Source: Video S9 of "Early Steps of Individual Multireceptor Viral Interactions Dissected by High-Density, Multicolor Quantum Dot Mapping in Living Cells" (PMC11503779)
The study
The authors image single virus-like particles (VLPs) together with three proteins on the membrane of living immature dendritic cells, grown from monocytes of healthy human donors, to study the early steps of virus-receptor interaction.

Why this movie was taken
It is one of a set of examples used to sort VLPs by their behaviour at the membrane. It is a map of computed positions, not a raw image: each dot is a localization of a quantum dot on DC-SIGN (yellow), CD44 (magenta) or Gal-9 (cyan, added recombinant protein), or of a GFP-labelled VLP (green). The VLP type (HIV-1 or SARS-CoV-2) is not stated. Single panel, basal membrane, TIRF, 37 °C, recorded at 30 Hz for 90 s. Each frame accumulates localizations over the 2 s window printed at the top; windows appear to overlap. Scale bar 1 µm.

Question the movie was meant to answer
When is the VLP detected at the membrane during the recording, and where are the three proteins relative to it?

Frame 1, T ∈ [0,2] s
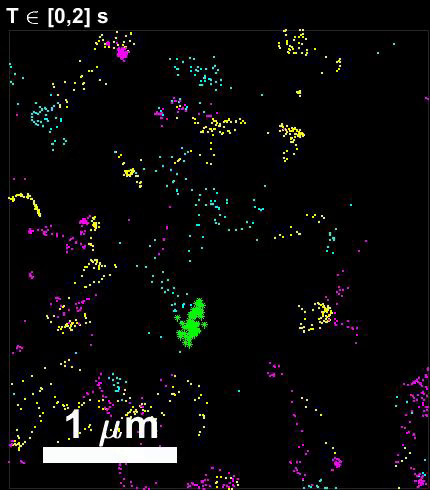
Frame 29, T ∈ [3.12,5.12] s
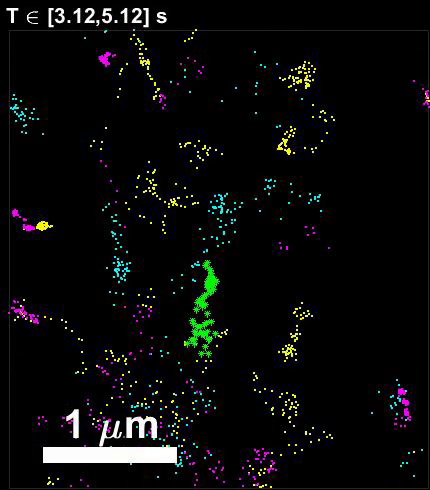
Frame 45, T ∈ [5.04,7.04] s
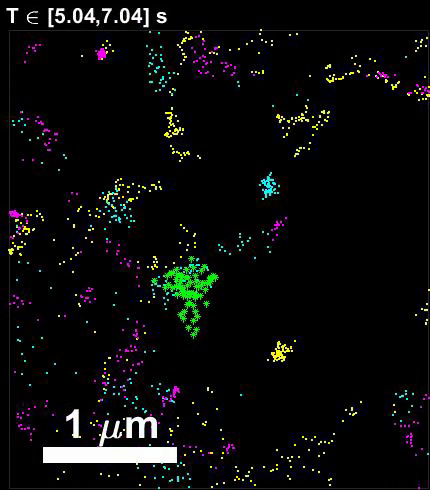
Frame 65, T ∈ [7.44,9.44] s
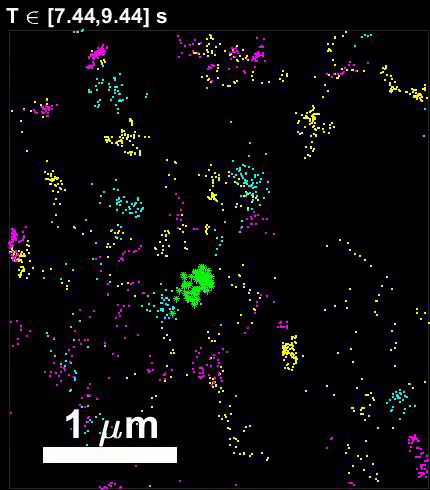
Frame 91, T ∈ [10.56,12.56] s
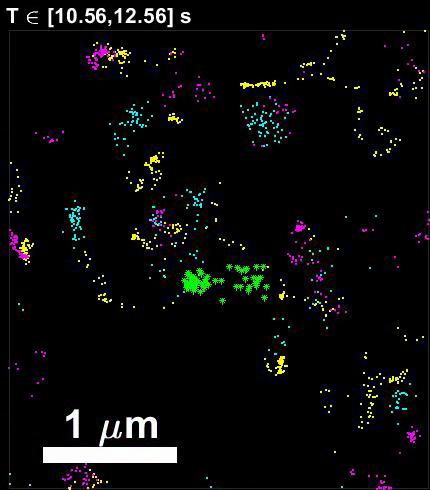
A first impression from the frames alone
One CD44 site stays compact for almost the whole recording and creeps slowly across the membrane. Seen: a compact CD44 patch lies near this corner in nearly every sampled window from 0 s to the end. It is missing only in the sheets at about 37-41 s, when it had just reached the field edge, and it reappears at that edge. My notes recognised it only late. Its distance from the nearest side border falls fairly steadily from roughly 0.8 µm to 0.3 µm by about 56 s, by eye about 10 nm/s. It then pauses and later shifts in another direction. DC-SIGN visits it at about 10-14 s and 26-31 s without visibly loosening it. The CD44 in the diagonally opposite corner does not shift the same way, so uniform sample drift is an unlikely cause. Known: CD44 can couple to cortical actin. Inference: this CD44 may report an anchor carried by slow cortical flow or remodelling, while most other traps last seconds. Continuity of a single quantum dot across the sheets is assumed.

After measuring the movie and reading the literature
A long-lived CD44 spot wanders slowly
One labelled CD44 spot can be followed for almost the whole 86 s and shifts by about half a micrometre, but the movie cannot tell apart slow random wandering, slow sample drift and an anchor carried by the cell's actin skeleton.

CD44 links the cell coat to the cortical skeleton, so a spot that stays compact for a minute and slides steadily could mark an anchor moving with actin. The first reader saw such a spot in the corner near the clock.

The tests that would decide the cause, beads for drift and an actin channel or inhibitor, do not exist for this file, and the drift test I could run was inconclusive.

The spot is real: one object in one movie. It forms one continuous ridge and is tracked in 347 of 360 windows; the single gap follows its reaching the top border, and it returns within about 10 nm in x. Because windows overlap, the dots added at each step can be isolated: about eight at the 99th percentile per 0.24 s, 33 nm spread, as one quantum dot would give at 30 Hz. It is mostly compact (46 nm median radius) but loosens to 80-100 nm several times. Such tracks are rare: it is the only one of 238 CD44 tracks here reaching 20 s, and each of three other movies has one to three.

It moves 532 nm by 56 s at 7.2 nm/s leftward, nearly stops, then shifts 258 nm in y at 75-81 s. 'Steady' is generous: steps show no positive autocorrelation, and 17% of random walks give as straight a trace. In favour of direction, net distance is somewhat large (p 0.02-0.04, chosen by eye) and the MSD steepens at long lags.

Drift is neither shown nor excluded. My first average of other compact spots gave -5.7 nm/s, like the patch. That did not hold: seven refined estimates gave -0.5 to -4.7, all intervals including zero, and the method recovers only half of an imposed 10 nm/s. By this method the patch itself, -4.2 ± 4.2, cannot be told from the others or from zero. Pure drift is unlikely, since the late y shift was not shared and the opposite corner moved differently, but a shared part of the leftward creep remains possible.

Clear steady creep repeated in one of three movies, si_009, where CD44 travels 963 nm with DC-SIGN and Gal-9; Fig. 3 plots an event of that kind. The paper already proposes CD44-actin coupling and plots slow CD44 (Fig. S3). Tethered CD44 is known from quantum-dot tracking (PMC7548125).

Judgement: observation confirmed for this one spot; mechanism untested; most likely an ordinary low-mobility CD44 wandering slowly.

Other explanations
1. CD44 anchor carried by local cortical actin flow (first reader). About 18%. For: long-lag exponent about 1.2 and net displacement p 0.02-0.04; CD44 is a known picket. Against: steps not persistent, direction changes late, and through a common estimator the patch (-4.2 ± 4.2 nm/s) is not separable from other spots (-3.4, CI -8.1 to 0.9) or from zero. Actin not imaged.

2. Stage or whole-cell drift alone. About 7%. For: mean x of other spots is leftward in every estimate in this movie, and my estimator halves a known drift. Against: all refined CIs include zero; field cross-correlation of CD44 peaks at 0-3.5 nm/s; the late +258 nm in y is not shared (other spots -52 to +22 nm per 2.16 s); opposite-corner CD44 moved +13 nm/s in y at 0-22 s while the patch did not. The static spot at 57-76 s (21 nm) bounds drift only when the patch's x was also nearly still (+2.8 nm/s).

3. Several CD44 molecules in turn. About 5%. Against: dot counts, spread, continuous ridge. For: at least 3 s out of the field; identity is not plotted.

4. Internalised vesicle or debris. About 5%, untestable here.

Side rival: yellow beside it may be a DC-SIGN partner or channel leakage (QD655/QD705). Yellow within 80 nm is about 10 times that at 600 nm (0.180 v 0.017 dots per step) and nearly absent at 53-73 s while magenta counts hold. Unresolved; the same-step distance is a weak minimum only (96 nm against 97-136 nm at other lags).

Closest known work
Nearest: PMC7548125 (opened): quantum-dot tracking of CD44 at 33 Hz in endothelial cells, seconds-long immobilisation between mobile bursts, about 40% of time tethered apically, spectrin dependent. Same: one CD44 staying compact. Left as new: a single example lasting over 80 s in a dendritic cell, with slow net displacement of unproven cause.
PMC10065798 (opened): Siglec-1 tracking in dendritic cells, about 28% immobile (<0.002 µm2/s) in immature cells, formin-dependent confinement; other receptor.
PMC13564907 (opened, CD44 passages): actin and class II myosin dependent CD44 nanoclustering.
PMC2518865 (abstract only): virus particles with 'confined movement with a slow drift'; same motion class, other object.
PMC11503779 (source, opened): Fig. 3 persistent CD44.

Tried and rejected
My own first claim, that the creep equals a significant shared leftward drift (-5.7 nm/s): withdrawn. Refined centroids, other thresholds and other start phases gave -0.5 to -4.7 with all CIs including zero, and an imposed +10 nm/s shift was recovered as about +5. Same estimator in si_011 and si_012: +2.5 and -0.4 nm/s in x, CIs including zero.
Field cross-correlation: DC-SIGN and Gal-9 peaks scattered at longer lags. Velocity correlation with other spots over 2-4 s: near zero, insensitive to slow drift.
'DC-SIGN visits without loosening': radius v yellow count r = 0.15, only 5 windows with at least 8 yellow dots, radius 64 v 48 nm; not testable.
Gal-9 beside the patch: essentially none.
First-pass long tracks si_011 41-81 s and si_012 28-86 s jumped between spots, not counted. The si_011 0-86 s track was at most 51 s with strict linking.
Duplicate frames: none among kept frames.

